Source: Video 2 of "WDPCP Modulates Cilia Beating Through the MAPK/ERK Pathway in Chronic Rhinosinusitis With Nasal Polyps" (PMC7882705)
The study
The authors compare human nasal polyp tissue, taken at surgery from patients with chronic rhinosinusitis with nasal polyps, with ethmoid sinus mucosa from control subjects. They also use cultured human sinonasal epithelial cells to test what WDPCP and MAPK/ERK signalling do in ciliated cells.

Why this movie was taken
It is the nasal polyp example for the cilia beating measurements on patient tissue; Video 1 is the control mucosa. The file was matched by its number to the supplement's list; the frames carry no label. It is a single greyscale view of a fresh, untreated tissue sample, with no fluorescent marker described. Clinical samples were used within 30 min of collection, at 25 °C. The camera recorded at 100 frames per second, 15 s per recording; the file has 256 frames, and it is not stated whether these are consecutive camera frames or how fast they are played. No clock or scale bar is shown.

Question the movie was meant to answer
Do cilia on nasal polyp tissue beat, and how does their beating compare with that on control mucosa?

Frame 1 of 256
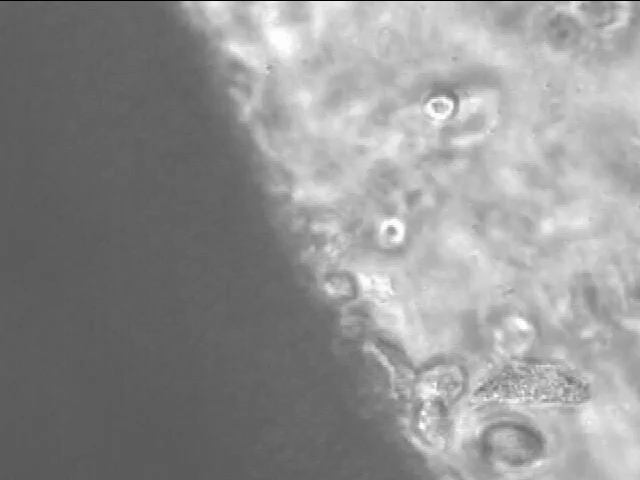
Nasal polyp mucosa normally carries a pseudostratified epithelium in which multiciliated cells, mucus-secreting goblet cells and basal cells sit over swollen, inflamed stroma. Each multiciliated cell bears a few hundred motile cilia, whose axonemal dyneins burn ATP to slide microtubule doublets and bend the shaft. Coordinated strokes, aligned across cells by planar polarity, push mucus along the airway. In chronic rhinosinusitis with polyps this clearance is often impaired, with cilia lost, disordered or slowed. The recording tests whether cilia on this freshly excised, untreated tissue still beat, and how that compares with control mucosa. At 25 °C any beating should be slower than at body temperature.

Here the tissue is a thick, mottled mass bordering what is probably clear fluid. Its margin is uneven: rounded cells bulge from the lower stretch, beside a dome-shaped, densely granular body that may be a loosened epithelial or secretory cell. The small, highly refractile rings over the tissue could be red blood cells, shed cells or droplets; without labels I cannot tell. No distinct ciliary fringe stands out along the margin, but cilia are only about 0.2–0.3 µm thick and easily lost in blur, so a single still cannot show whether they are absent, idle or beating. Movement in later frames must decide that.

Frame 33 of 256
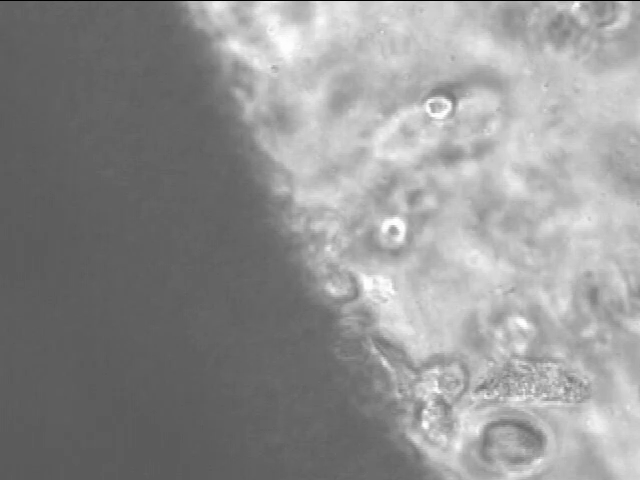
The polyp margin is already moving in a rhythm, probably the pull of beating cilia. A fuzzy tuft just outside the thin flap swells into a ring-like outline around frames 7 to 10, fades, and swells again around 31 to 33. The flap and the cells beside it are rocked in step, so one cycle takes roughly 22 frames. If these are consecutive camera frames, that is between four and five beats per second, within reach of airway cilia at 25 °C. Single ciliary shafts cannot be made out, so the tuft is read as cilia from its rhythm and its place on the fluid side of the cells.

Deeper in, a slower change runs underneath. Beside the upper refractile body, a soft, pale-edged outline gradually lengthens toward the free margin and has become an elongated loop by this frame, while both refractile bodies and the granular body stay almost in place. The loop may be mucus or a blurred cell fold dragged along or moving through focus.

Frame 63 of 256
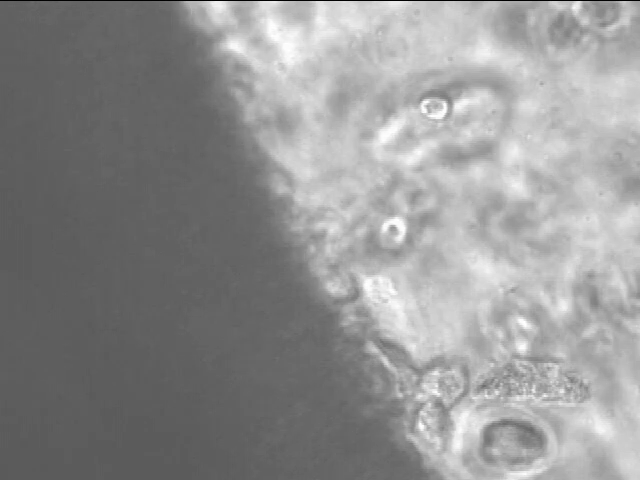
The polyp margin keeps its rhythm, and the flap now shows it clearly: its pale edge swings toward the fluid around frame 50 and back toward the tissue around frames 38 and 62, while its cell end stays anchored. The fuzzy tuft outside it swells again at about frames 54 to 56, one cycle of roughly 22 frames after the last time, without travelling along the edge. The neighbouring marginal cells are rocked at the same pace. Recurring, local motion of this kind is what tethered beating cilia would produce. Passive fluttering of a mucus strand would need some rhythmic source of its own, and excised tissue has no pulse to supply it.

Deeper in the tissue, the loop's tip has stopped advancing and its pale edges have sharpened, while the upper refractile body has shifted only slightly. That weakens my earlier idea of mucus being dragged along: a fold or soft mass tilting or moving slowly through the focal plane now fits better.

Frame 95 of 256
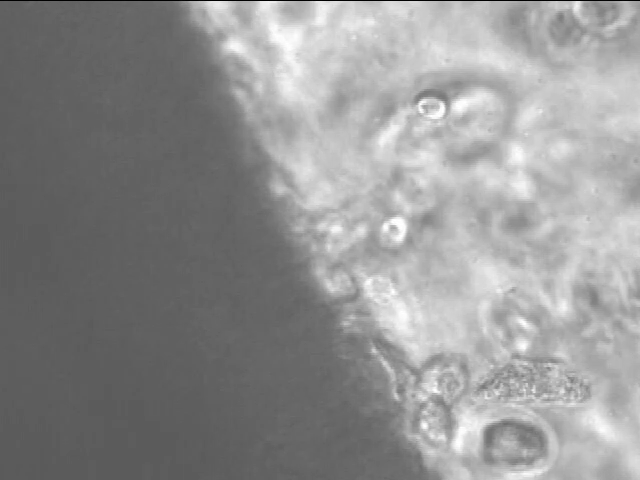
The polyp's cilia are probably still beating at the same pace, since the flap beside the paired rounded cells swings through more full cycles here. Its pale edge reaches toward the fluid around frame 72 and again by about 94, and folds back toward the tissue around frame 86, so the flap alternates between a narrow strand and a more open loop while anchored at its cell end. The excursion is about a quarter of the upper refractile body's width. The fuzzy tuft outside it forms its ring-like outline again near frames 74 to 76. The granular body and large oval cell farther in rock much less, as expected if the force is applied at the free surface.

Deeper in, the loop's far end blurs and fades without retreating, while its refractile body creeps only slightly. That supports slow movement through the focal plane over mucus transport. Higher along the margin, a granular patch gradually brightens, also more like slow tissue shifting than a beat.

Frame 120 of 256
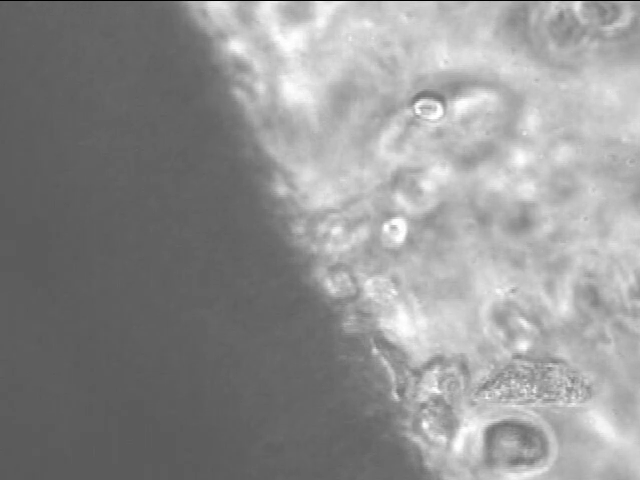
The polyp margin goes on being rocked about once every 22 to 24 frames, with the flap folding back near frame 110 and reaching out again by about frame 120. The tuft beyond it is seen again near frame 102. The squared cell, the paired cells and the tissue around the lower refractile body sway nearly in step with the flap. Cilia along this stretch are therefore probably beating at one shared pace. I cannot follow a wave passing from cell to cell, and swaying soft tissue would blur small delays between cells.

Between the two refractile bodies, a rounded outline with a darker centre gradually emerges, probably a cell coming into focus, while the lower refractile body stays put. The loop's blurred far end regains a curved edge, so its earlier fading was not steady one-way passage through focus. The upper refractile body flattens to a narrower oval, as a tilting disc such as a red cell would, though a deforming cell is also possible.

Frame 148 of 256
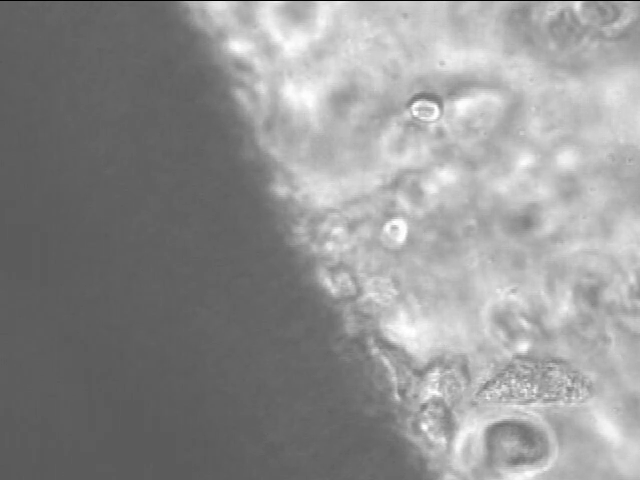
The polyp margin keeps its rhythm, but the flap now responds less: after about frame 134 its swing shrinks to a fraction of the earlier one, while the lower margin as a whole still rises and falls with a peak near frames 123 and 145. The beat has therefore not stopped. More likely the flap has tilted or been left with a weaker pull, although fewer or feebler strokes beside it would look the same. The tuft outside the flap is fainter here.

At depth, slow shifting continues. The upper refractile body keeps its flattened shape and creeps slightly toward the free edge, while the loop beside it softens again. The rounded outline between the two refractile bodies loses its complete border and becomes patchy, keeping a dark centre, so it was probably a cell moving through focus and not a structure forming. The lower refractile body holds its place apart from the small rocking. This gradual drift is much slower than the beat and needs a separate cause, such as weak flow or relaxation of the cut tissue.

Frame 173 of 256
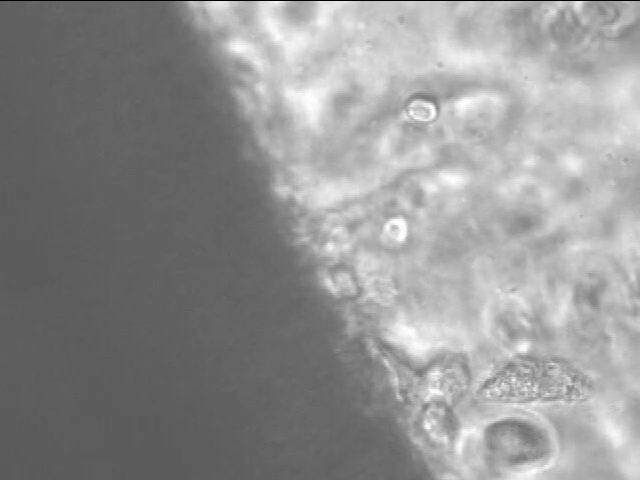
The polyp's margin is still driven at about the same pace, with the cells of its lower stretch displaced together again near frame 172. A wispy fringe is visible beyond the flap and its outline keeps changing, which fits cilia working there, though single shafts remain unresolved.

A long fold or layer boundary is now coming into focus between the two refractile bodies. Its broken dark line gradually joins into one edge running inward from the free margin, and the rounded, dark-centred outline above the lower body lies just beneath it, so a cell or knob probably sits against the fold. The upper refractile body creeps slightly farther toward the free edge and turns to a slanted, fuller oval. Partly undoing its earlier flattening favours a tilting disc, perhaps a red cell, over lasting deformation.

The small cell's outline sharpens into a squared ring, and the flap and paired cells gain clearer borders, all without detaching. This gradual sharpening suggests a slow change in tilt or depth on top of the beat.

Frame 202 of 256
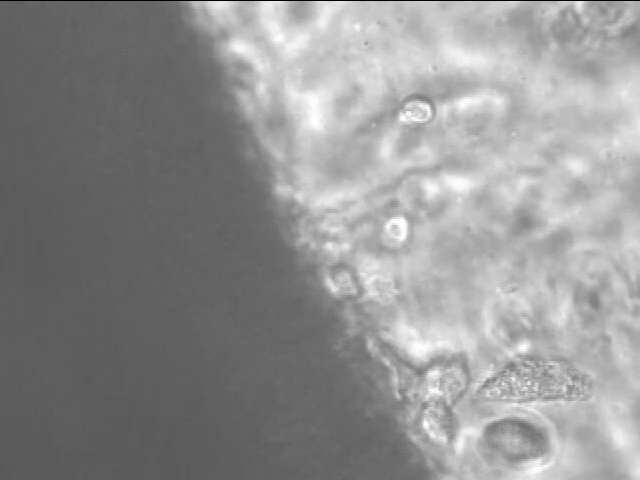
The polyp shows two motions at once: a small rocking of the margin, repeating about every 22 frames as cilia probably push on it, and a slow creep of one layer past another. The paired cells reach the same side of their sway near frames 172 and 190, so the beat persists although the flap itself now moves little.

The fold between the two refractile bodies reads as a continuous boundary, its dark edge sharpening step by step and reaching farther inward, while the rounded outline beneath it weakens. The upper refractile body slides steadily toward the free margin while the lower one stays put. If that body is a red cell about 7 µm wide and the frames are consecutive, it moves at about 3 µm per second. For comparison, ink particles at room temperature were carried at about 7 µm per second on polyps and 15 on turbinate mucosa (PMC10827508). Tissue relaxation or weak flow would be enough to explain the creep, and a body stuck to the tissue says little about mucus flow.

The small squared cell, flap and paired cells stay attached, and the large oval cell's interior becomes better defined.

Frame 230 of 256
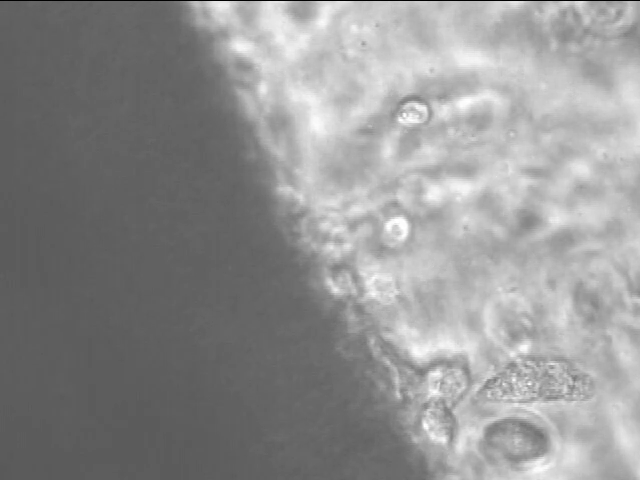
The polyp margin is still being rocked, with shared displacements of the marginal cells near frames 210 and 230, so the cilia have probably kept beating. The wisps beyond the flap also change shape from frame to frame without moving away. The cells are pushed but stay attached.

The slow motion underneath continues. The fold between the two refractile bodies is leaving focus: its dark edge softens stepwise and breaks into patches, while the pale outline on the deep side of the upper refractile body gains a darker centre. Neighbouring layers therefore change focus differently, which fits soft, swollen tissue deforming unevenly better than the whole sample moving. The fold's gradual rise and loss spans several tens of frames, longer than a single cycle of the margin's rocking, so the two are separate processes.

The upper refractile body creeps slightly farther toward the free edge and looks rounder, again like a slowly turning disc, while the lower one stays fixed. At the margin, the small squared cell loses its crisp ring and the lower of the paired cells rounds slightly.

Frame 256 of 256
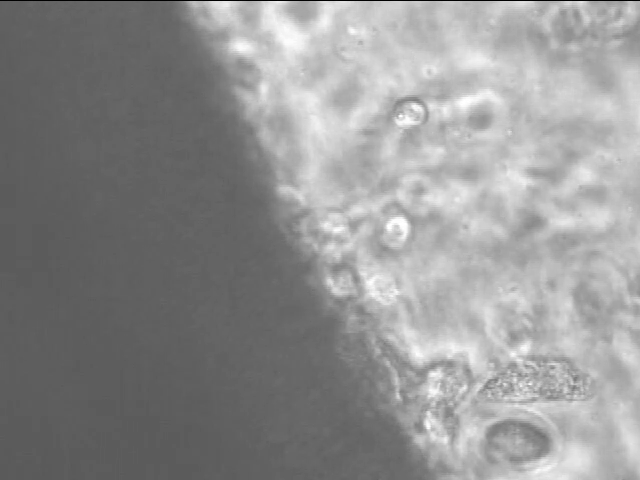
The polyp ends the recording with its margin still rocking, its last clear shared displacement falling near frame 232. Across the whole file the margin goes through about eleven cycles, one every 22 to 23 frames. If the frames are consecutive, that is about 4.5 per second. The rocking is strongest at the free edge and fades deeper in, which points to a force applied at the surface, as beating cilia would, and against vibration of the whole sample. The shafts themselves are too blurred to show stroke shape or direction.

The tissue also keeps shifting slowly through focus. Just above the lower refractile body, the rounded outline with a darker centre becomes clear again, as it was around frame 120, which favours slow rocking there over one-way settling. The pale outline on the deep side of the upper refractile body closes into a ring with a dark centre, while that body creeps only slightly toward the free edge and the lower one stays fixed.

The lower of the paired cells loses its smooth, rounded border within about ten frames and then stays ragged but attached. Tilting out of focus is likelier than rupture, since no contents visibly escape.

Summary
In healthy airway mucosa, multiciliated cells use dynein-driven, coordinated strokes to move mucus; in polyps this clearance is often impaired. Here the polyp margin rocked rhythmically, about eleven cycles in the file or one every 22 to 23 frames, probably because cilia along it were beating. A fuzzy tuft outside the thin flap swelled near frames 8, 32, 55, 75 and 102, and the flap swung back and forth until about frame 134, then moved less while the marginal cells kept the rhythm. The rocking was strongest at the free edge and fell to about half or less deep in the tissue. Beneath it ran slower changes. A loop beside the upper refractile body lengthened by frame 33, sharpened by 63, then lost and regained focus. Between the two refractile bodies a rounded outline appeared near frame 120, weakened as a fold beside it sharpened from about 173 to 202, and cleared again by 256. The upper body crept toward the free margin by about its own width, while the lower one hardly moved. Weak flow or relaxation of cut tissue could drive this drift. If frames are consecutive, everything happened within about 2.6 s.

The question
Cilia on this polyp most likely beat: tuft, flap and marginal cells repeat one rhythm throughout, clearest from frame 1 to 134, though single shafts are not resolved. If the frames are consecutive at 100 per second, the pace is about 4.5 beats per second. The paper's control mucosa recording (Video 1), measured the same way, repeats about every 26 frames, or 3.9 per second on the same assumption. So in this pair of recordings the polyp is not slower. One recording each cannot give a group comparison, and the beat is read partly from swaying tissue, so stroke shape, amplitude and coordination remain open. In other work, polyps and turbinates beat at similar rates near 24 °C (7.8 and 7.5 Hz), yet polyps moved ink particles only half as fast (PMC10827508). Known frame timing, sharper focus on the ciliary border and several patients would be needed.

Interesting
First, tissue near the lower margin sways nearly in step, within a few frames across many cells (frames 1 to 134). It may mean that neighbouring cilia share a pace, but soft tissue tied together would also sway as one; I am unsure. Imaging the ciliary border in focus while tracking beads would show whether strokes share timing and direction.

Second, the upper refractile body slid toward the margin while its neighbour stayed almost fixed (frames 1 to 256). The movement is clear; that it reflects patchy mucus adhesion or layers shearing is a guess. Tracking beads at several depths, with and without a mucolytic, would test this.

Third, rounded cells and a flap sit loosely along the margin from frame 1 and are tugged at the beat. They could mean weakened epithelial attachment in the polyp, but surgical damage is as likely; my confidence is low. E-cadherin, ZO-1 and viability staining in gently handled polyp and control samples would help separate these.

